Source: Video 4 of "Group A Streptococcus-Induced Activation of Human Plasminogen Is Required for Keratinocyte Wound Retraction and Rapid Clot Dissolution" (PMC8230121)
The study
The authors scratch layers of cultured human HaCaT keratinocytes with a 27-gauge needle and film the wound live. They ask how Group A Streptococcus, human plasminogen (hPg) and its active form plasmin, alone or combined, affect the wound edges. Bacterial strains lacking the plasminogen-binding protein PAM or the activator streptokinase are also tested.

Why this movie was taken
It is the plasminogen-only condition, 7 µg/ml hPg with no bacteria, for comparison with the other treatments. Cells were grown to about 90% confluency and put in serum-free medium. Single transmitted-light (greyscale) panel, 20x objective, no fluorescent marker; the paper mentions DIC images of the cell layer. Images every 10 min for 10 h at 37°C, 5% CO2. Scale bar 100 µm. A clock in minutes is at top left; the first usable frame reads 10 min and the last reads 0 min, so the sequence probably restarts within the file (not confirmed).

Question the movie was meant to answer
With plasminogen but no bacteria, do the wound edges change position over time, and if so in which direction and when?

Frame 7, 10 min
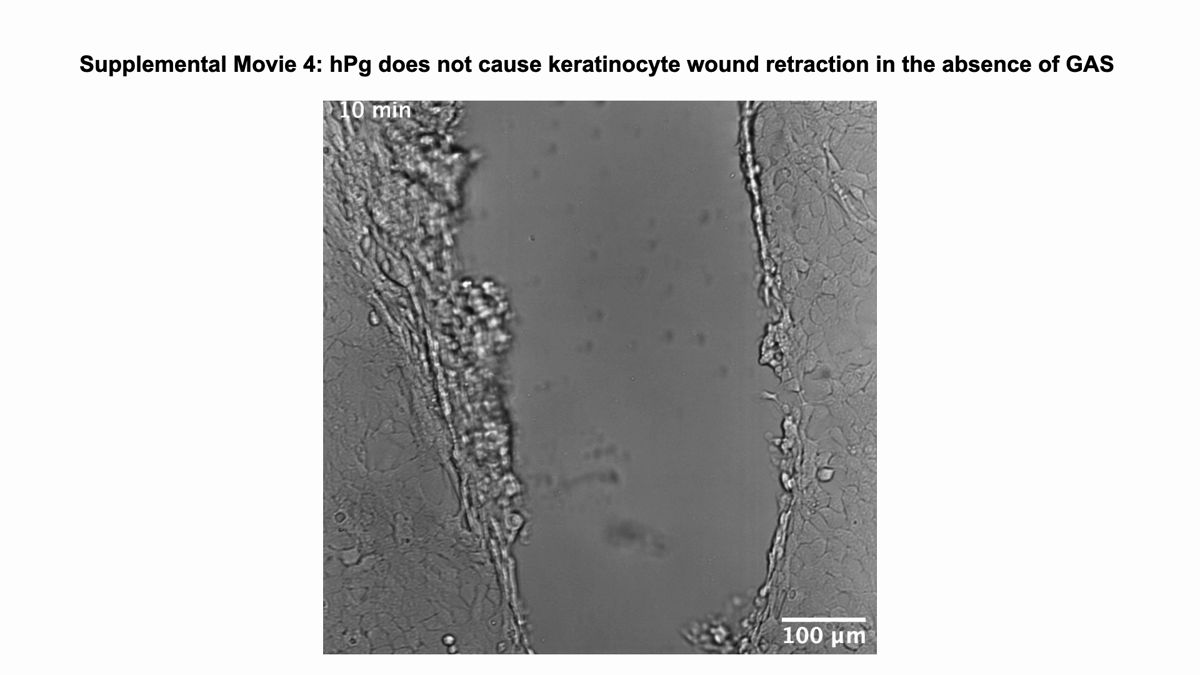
HaCaT keratinocytes form a flat epithelial sheet, held to one another by cadherin junctions and desmosomes and to the substrate by integrins. When a sheet like this is cut, rim cells normally lose contact on one side, extend lamellipodia through Rac and Arp2/3-driven actin assembly, and pull their followers into the gap over hours. Actomyosin tension pulls the other way, so the edge moves according to the balance between traction, adhesion and contractility. Plasminogen is an inactive zymogen that binds cell-surface lysines. Keratinocyte uPA, or streptokinase from the bacteria, can convert it to plasmin, which could digest matrix and loosen adhesion. With no bacteria here, the movie asks whether plasminogen plus whatever activator the cells supply is enough to shift the edges.

At 10 min the wound is fresh and open, roughly 300 µm across and bare of attached cells. The needle has peeled and heaped cells into a thick, refractile ridge along one margin, and left a thin, folded rim with small clumps along the other. The heap has already recoiled: its bulge fell back about 60 µm from its place in the opening 0 min image, probably stored elastic strain and contraction in poorly attached cells. The thin rim barely moved. Behind both, flat polygonal cells remain in a continuous sheet, so the damage looks confined to the margins. No broad lamellipodia are evident yet, though a few cells at a break in the thinner rim have pointed processes.

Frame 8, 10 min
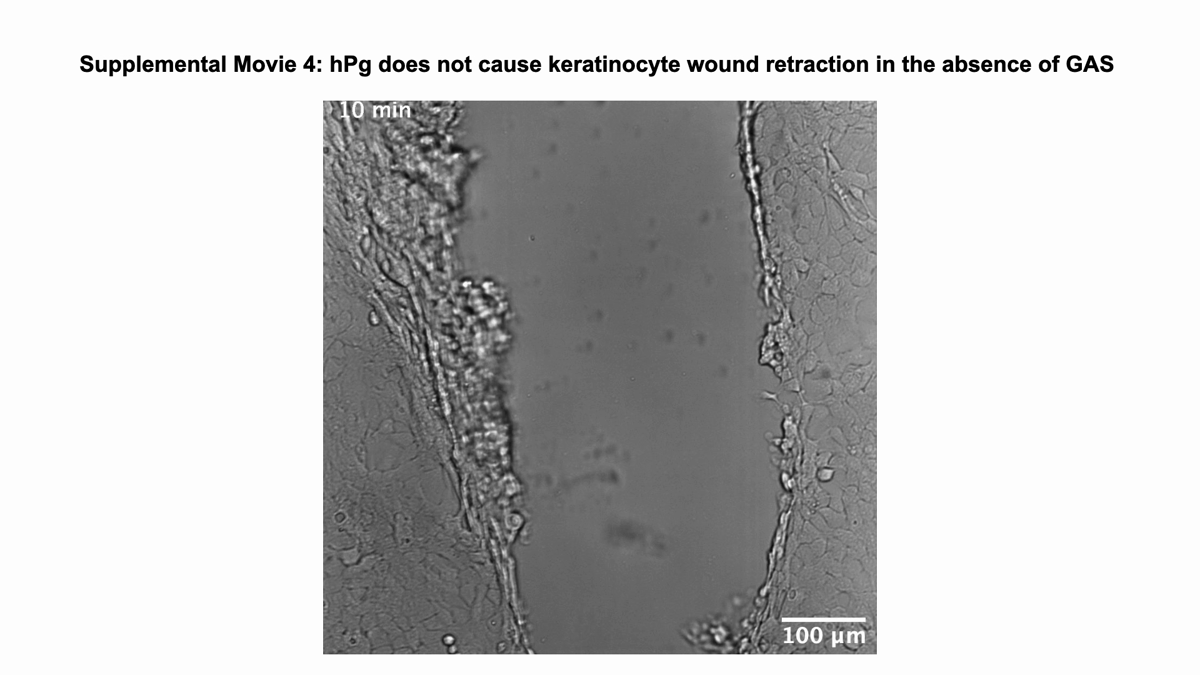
The keratinocytes show no change here, and none should be expected: the clock still reads 10 min, so this is the same time point held in the file, with no biological time elapsed. The heaped ridge, the thin folded rim and the pointed processes of the cells at the break all match the previous frame, down to individual cells. The stillness therefore says nothing yet about whether plasminogen leaves the sheet stable, or whether the cells' own uPA is making enough plasmin to loosen it.

The two margins also start from different states. The thin rim has hardly moved since 0 min and gives a firm starting position, whereas the heap has just recoiled and may still be settling. Epithelial rims in other scratch assays usually take tens of minutes to hours to spread, so the next comparison will come when the clock advances, with forward movement pointing to lamellipodial traction and backward movement to recoil, contractility or failing adhesion.

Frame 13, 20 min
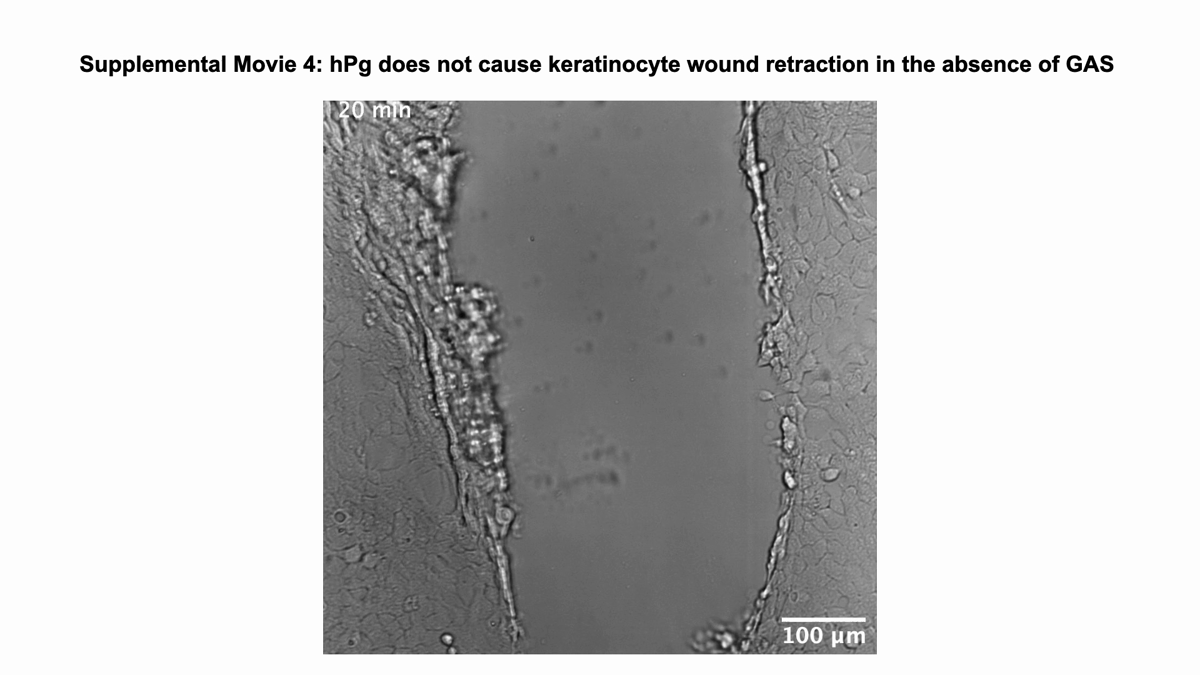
The heaped keratinocytes are still pulling together and settling back toward their own sheet, more slowly than in the first 10 min, while the opposite rim holds its position. In these 10 minutes the ridge's free face has drawn back by roughly 10-20 µm along much of its length, and its projecting lobes look more compact. Flat cells far behind the thin rim have not shifted, so this is not stage drift. The likely cause is actomyosin contraction and elastic recoil in cells that the needle peeled loose and that have little substrate grip. Plasmin loosening is possible but not needed to explain it, and the flat sheet behind has not visibly torn or withdrawn.

Along the thin rim, a few cells now show small membrane flaps at the gap side, perhaps the first protrusive activity. At the break, the pointed cell has become teardrop-shaped without advancing. Neither margin is yet clearly migrating, and the ridge's compaction should not be equated with retraction of the attached sheet.

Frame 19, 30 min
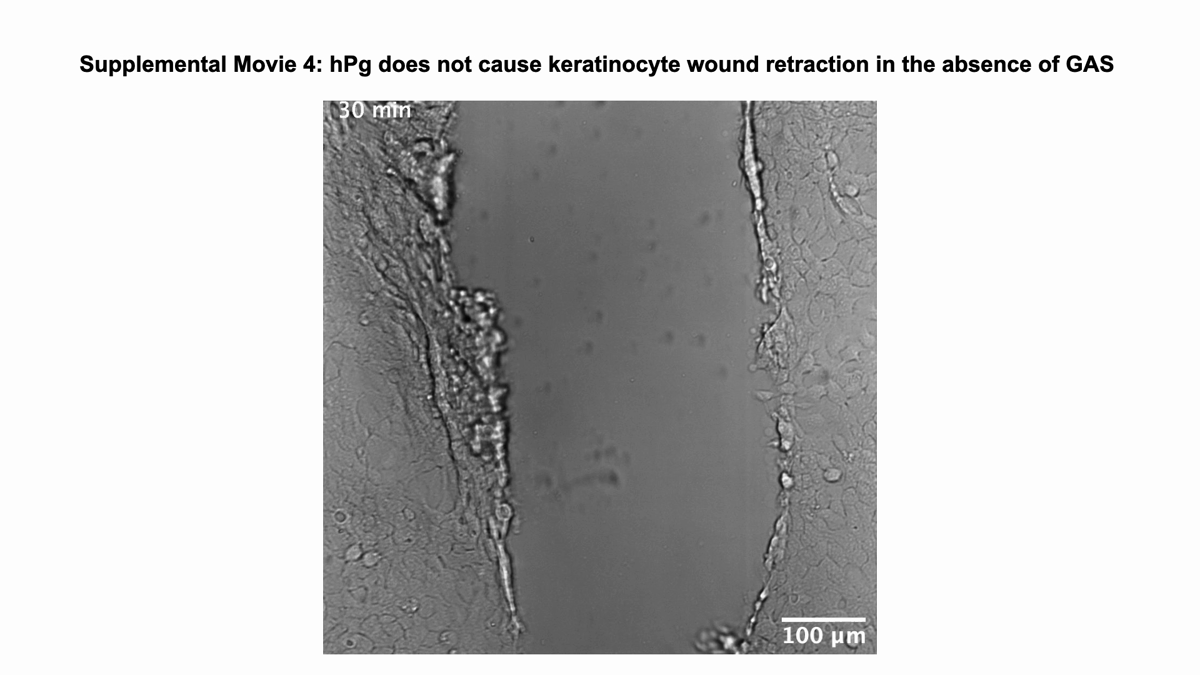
The heaped keratinocytes are now settling in place, and their earlier drawing-back has largely stopped. The ridge's free face stays within a few micrometres of its 20 min position along most of its length. The thick folds where it joins the sheet look thinner and less refractile, and individual rounded cells in the heap are easier to make out. Part of this is focus, because the flat cells behind the heap sharpen at the same time, so real flattening is likely but not yet secure. The cells are probably releasing stored elastic strain and starting to regain integrin contacts. A brief recoil that fades fits mechanical damage better than progressive plasmin digestion, which should keep loosening the edge.

Along the thin rim, the cells remain attached and some look broader, with short processes facing the gap near the break. Any advance is only a few micrometres, too little to call migration. The flat sheet behind both margins stays continuous.

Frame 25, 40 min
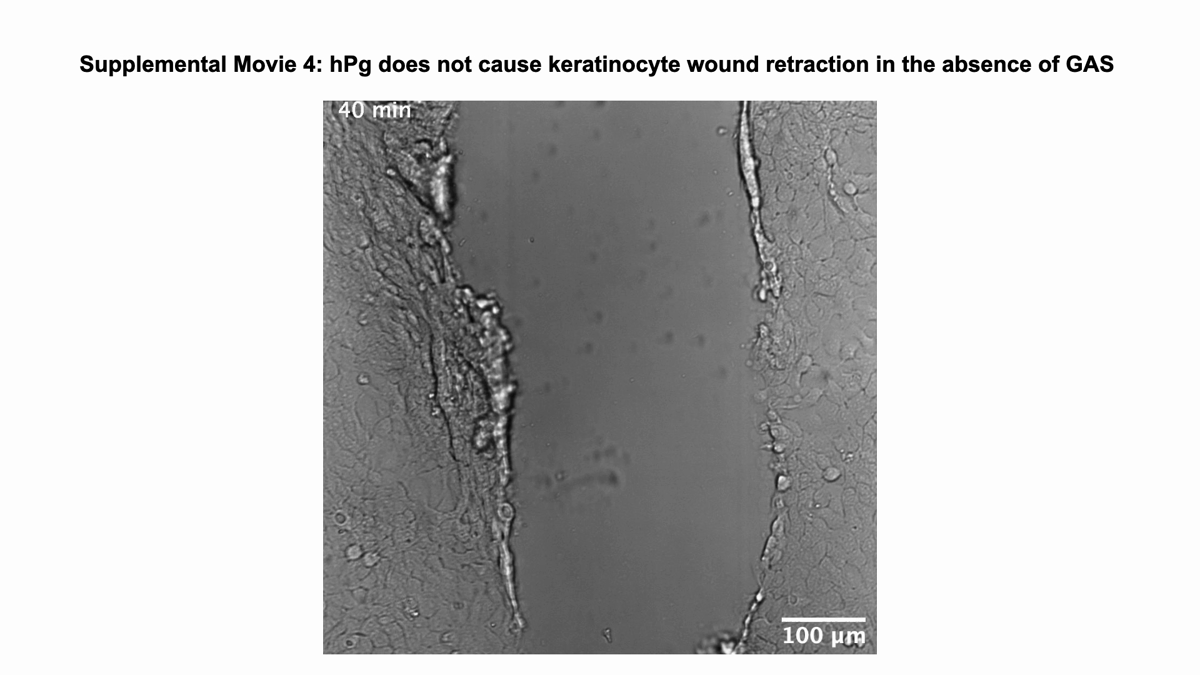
The keratinocytes at both margins are now edging into the gap, reversing the ridge's early recoil. The heaped cells have rearranged: the broad, lumpy mass has resolved into a narrower refractile cord along its free face, while the zone behind it has become flatter and less refractile. The cord's middle stretch lies roughly 10 µm farther out than at 30 min, although its blunt upper corner has rounded off. Cells in the heap are probably respreading on the substrate and pushing the still-folded rim ahead of them, with cell-cell tension keeping it taut.

The opposite rim has advanced about 5-10 µm in places, and cells at its break have flattened, losing the pointed profile seen earlier. Flat cells far behind that rim stay put, so this is real movement of the edge. Integrin-based spreading driven by actin assembly would explain it, though unfolding could contribute. Forward movement with intact sheets argues against adhesion failing through plasmin so far, but 10 minutes cannot establish sustained migration.

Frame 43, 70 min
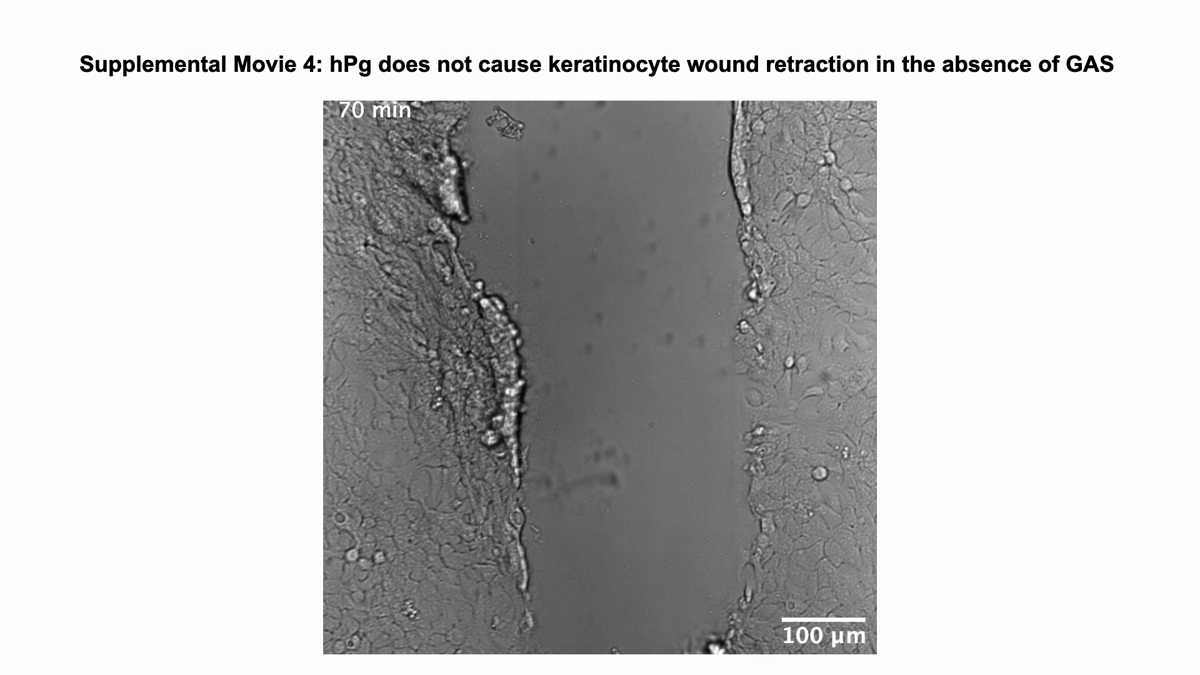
Both keratinocyte margins are now advancing steadily, so the edging seen at 40 min has become sustained spreading. Over these 30 minutes the thin rim moves roughly 10-25 µm into the gap, most at the break. It spreads out as it goes: its folds break up into small refractile remnants, and broad, flat cells take over the front at the break. This is probably Rac- and Arp2/3-driven lamellipodial spreading on new integrin contacts, although unfolding of the rim still contributes.

The heaped margin advances about 10-15 µm and keeps its refractile cord, probably because curled, poorly attached cells must regain grip first. Behind it, the heap continues to flatten into individual cells.

The margins move toward each other while flat cells far behind the thin rim stay put, so this is not stage drift. Both sheets remain continuous, so any plasmin made by the cells is not visibly overcoming adhesion. Just behind the break, one rounded cell becomes a close pair at about 60 min, as in mitosis; other rounded cells behind the rim could be mitotic or dying.

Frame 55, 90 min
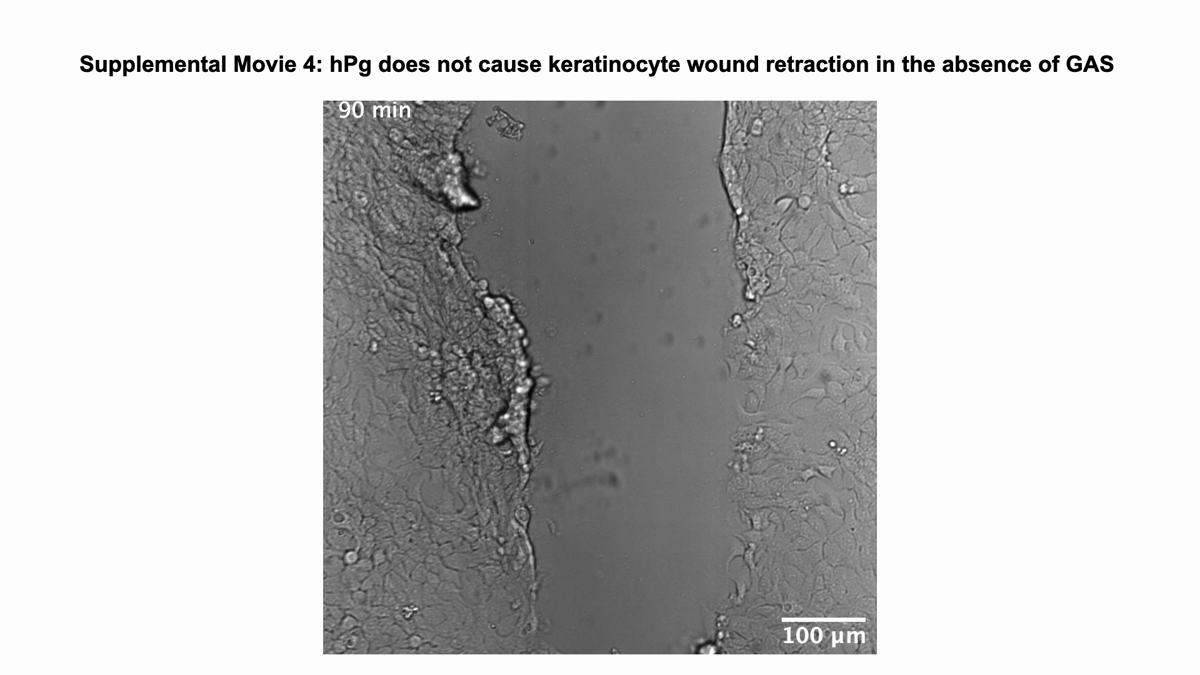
The keratinocyte sheets keep closing the wound at about the same pace. In 20 minutes the thin rim gains roughly 10-15 µm and the heaped margin about 10 µm. A small debris fragment on the bare substrate stays put, so this is movement of the cells.

At the break in the thin rim, flat cells still lead, probably by lamellipodial traction, while the folded stretch beside them bows into the gap as a smooth edge. The heaped cells remain a refractile cord, but small translucent flaps now project beyond it. These are perhaps its first lamellipodia, though blebs or loose debris are possible.

Just behind the break, the two halves of the cell that split at about 60 min flatten into tapered neighbours by 90 min, so at least some of the rounded cells were mitotic rather than dying. Division probably adds little to closure this early. Farther up that sheet, a second pair is different: one cell was already round while its formerly flat neighbour is drawing up into a teardrop. Daughters that respread and margins that advance show adhesion is working, and plasminogen alone has produced no visible loosening so far.

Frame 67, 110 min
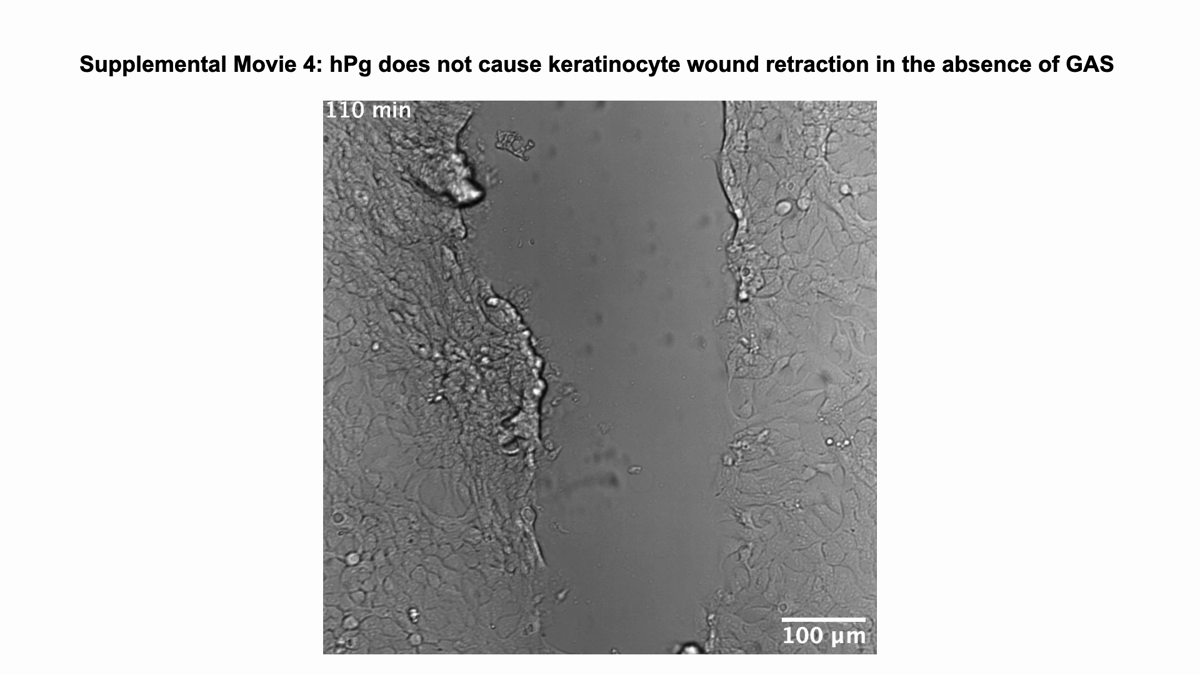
The keratinocytes keep closing the wound, but the heaped margin has now caught up with the thin rim in pace. Its cord gains about 10-15 µm in 20 minutes, and the flatter edge beyond it about 10 µm, so formerly curled cells are probably gripping and pulling better. The thin rim advances more unevenly: cells around the break move roughly 5-10 µm, while the taut folded stretch is almost still except for one small flap at its bend. That suggests local protrusion against a tensioned edge.

The translucent bits in front of the cord are probably shed fragments rather than lamellipodia: several now lie clear of it, having moved out faster than the cord itself. Behind the thin rim, the teardrop-shaped cell has rounded up beside its already round neighbour. It was flat at 60 min, so these are two cells rounding separately, perhaps to enter mitosis, and not daughters of one division.

Neither attached sheet retracts or tears, so plasminogen alone still shows no visible loosening.

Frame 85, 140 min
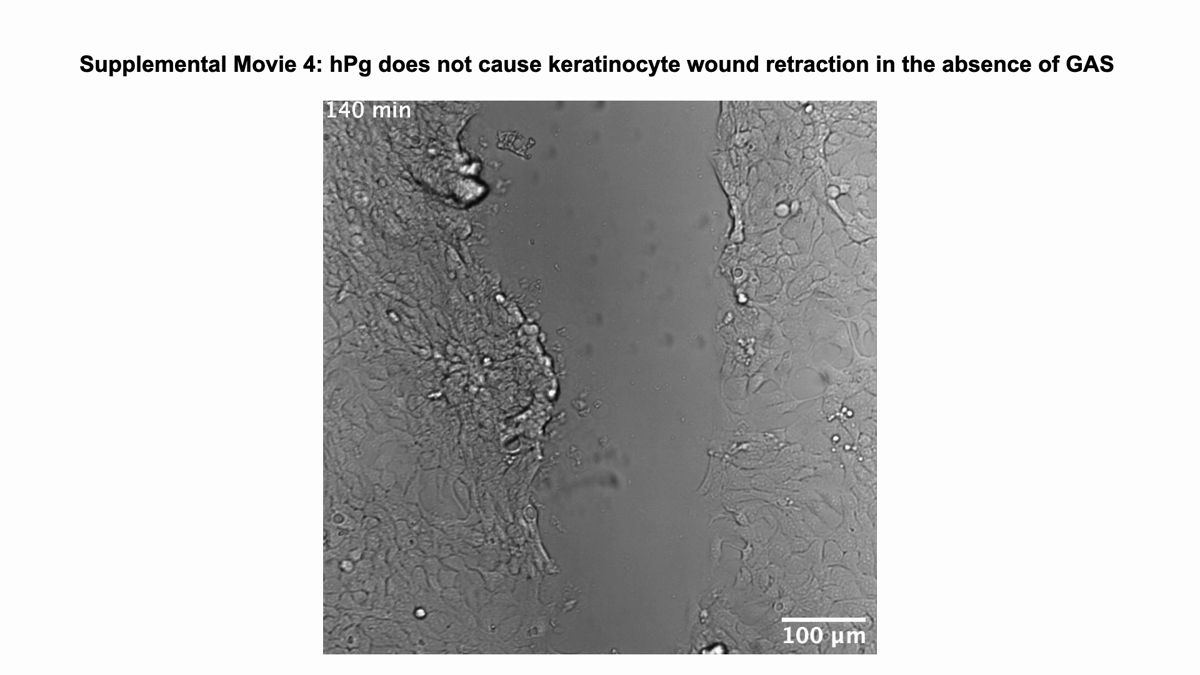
The keratinocytes continue to close the wound from both sides, and the folded rims are now giving way to spread cells. In 30 minutes the heaped margin gains roughly 15 µm at its bulge. Its cord breaks into a beaded row of separate rounded cells, as if a tensioned, curled edge is relaxing while more of its cells gain substrate grip. The translucent bits ahead of it separate and shift among themselves, so they are probably loose fragments and not the front of a hidden lamella.

Along the thin rim, part of the taut fold flattens and its edge advances about 10 µm, so tension had delayed spreading rather than stopped it. Cells at the break gain about 15 µm, and their front has a concave arc, probably contractile edge held between spreading cells. Farther back, one rounded cell splits at about 130 min and its halves flatten soon after, a likely division.

The sheet is also starting to part while its edge advances: well behind the break, cells now frame a smooth, clear patch roughly 35 µm across, either a small opening or a very thin cell. Stretch from the advancing front may be pulling sparse cells apart. Small refractile beads multiply nearby, perhaps one cell blebbing or dying, but neither margin retracts.

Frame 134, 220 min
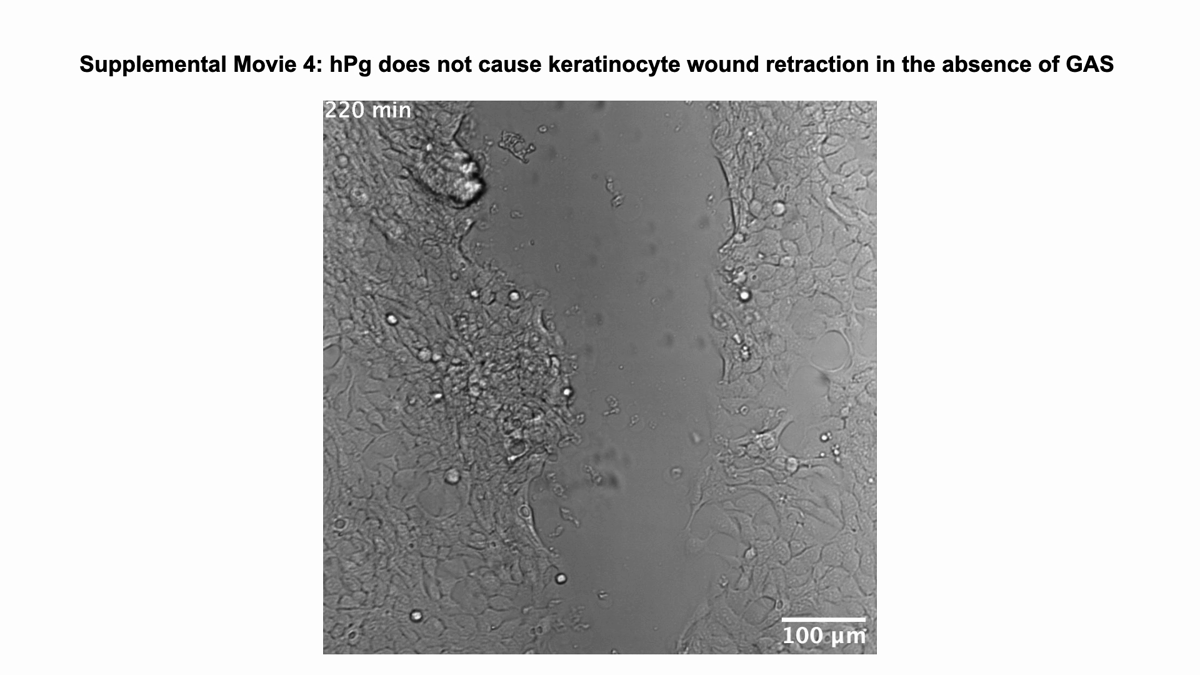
The keratinocytes finish unpacking most of the heap, but closure slows and largely ends on that side by about 190 min. Between about 160 and 190 min the beaded cord disperses into flatter cells, leaving a few bright rounded ones, and the bulge gains about 20 µm, nearly all before 190 min. The earlier, faster advance was probably partly unfolding; what remains is crawling by attached cells. The thick clump higher on that margin barely moves.

On the thin rim, flat cells below the break advance perhaps 15-20 µm, probably by lamellipodial traction. The upper, formerly folded stretch does the opposite: after about 150 min its taut edge starts to draw back, by roughly 10 µm in places. Just behind the break, a few cells draw into a star-shaped group bordered by smooth arcs, suggesting local contraction. Around it the sheet opens further: the clear patch persists, and a rounder oval about 45 µm across is framed by thin strands by 220 min.

The translucent bits scatter or rest in place as the bulge reaches toward them, so they are loose fragments. With plasminogen alone, protrusion and contraction now dominate on different stretches of one rim; serum-free stress or weaker traction could explain the slowing.

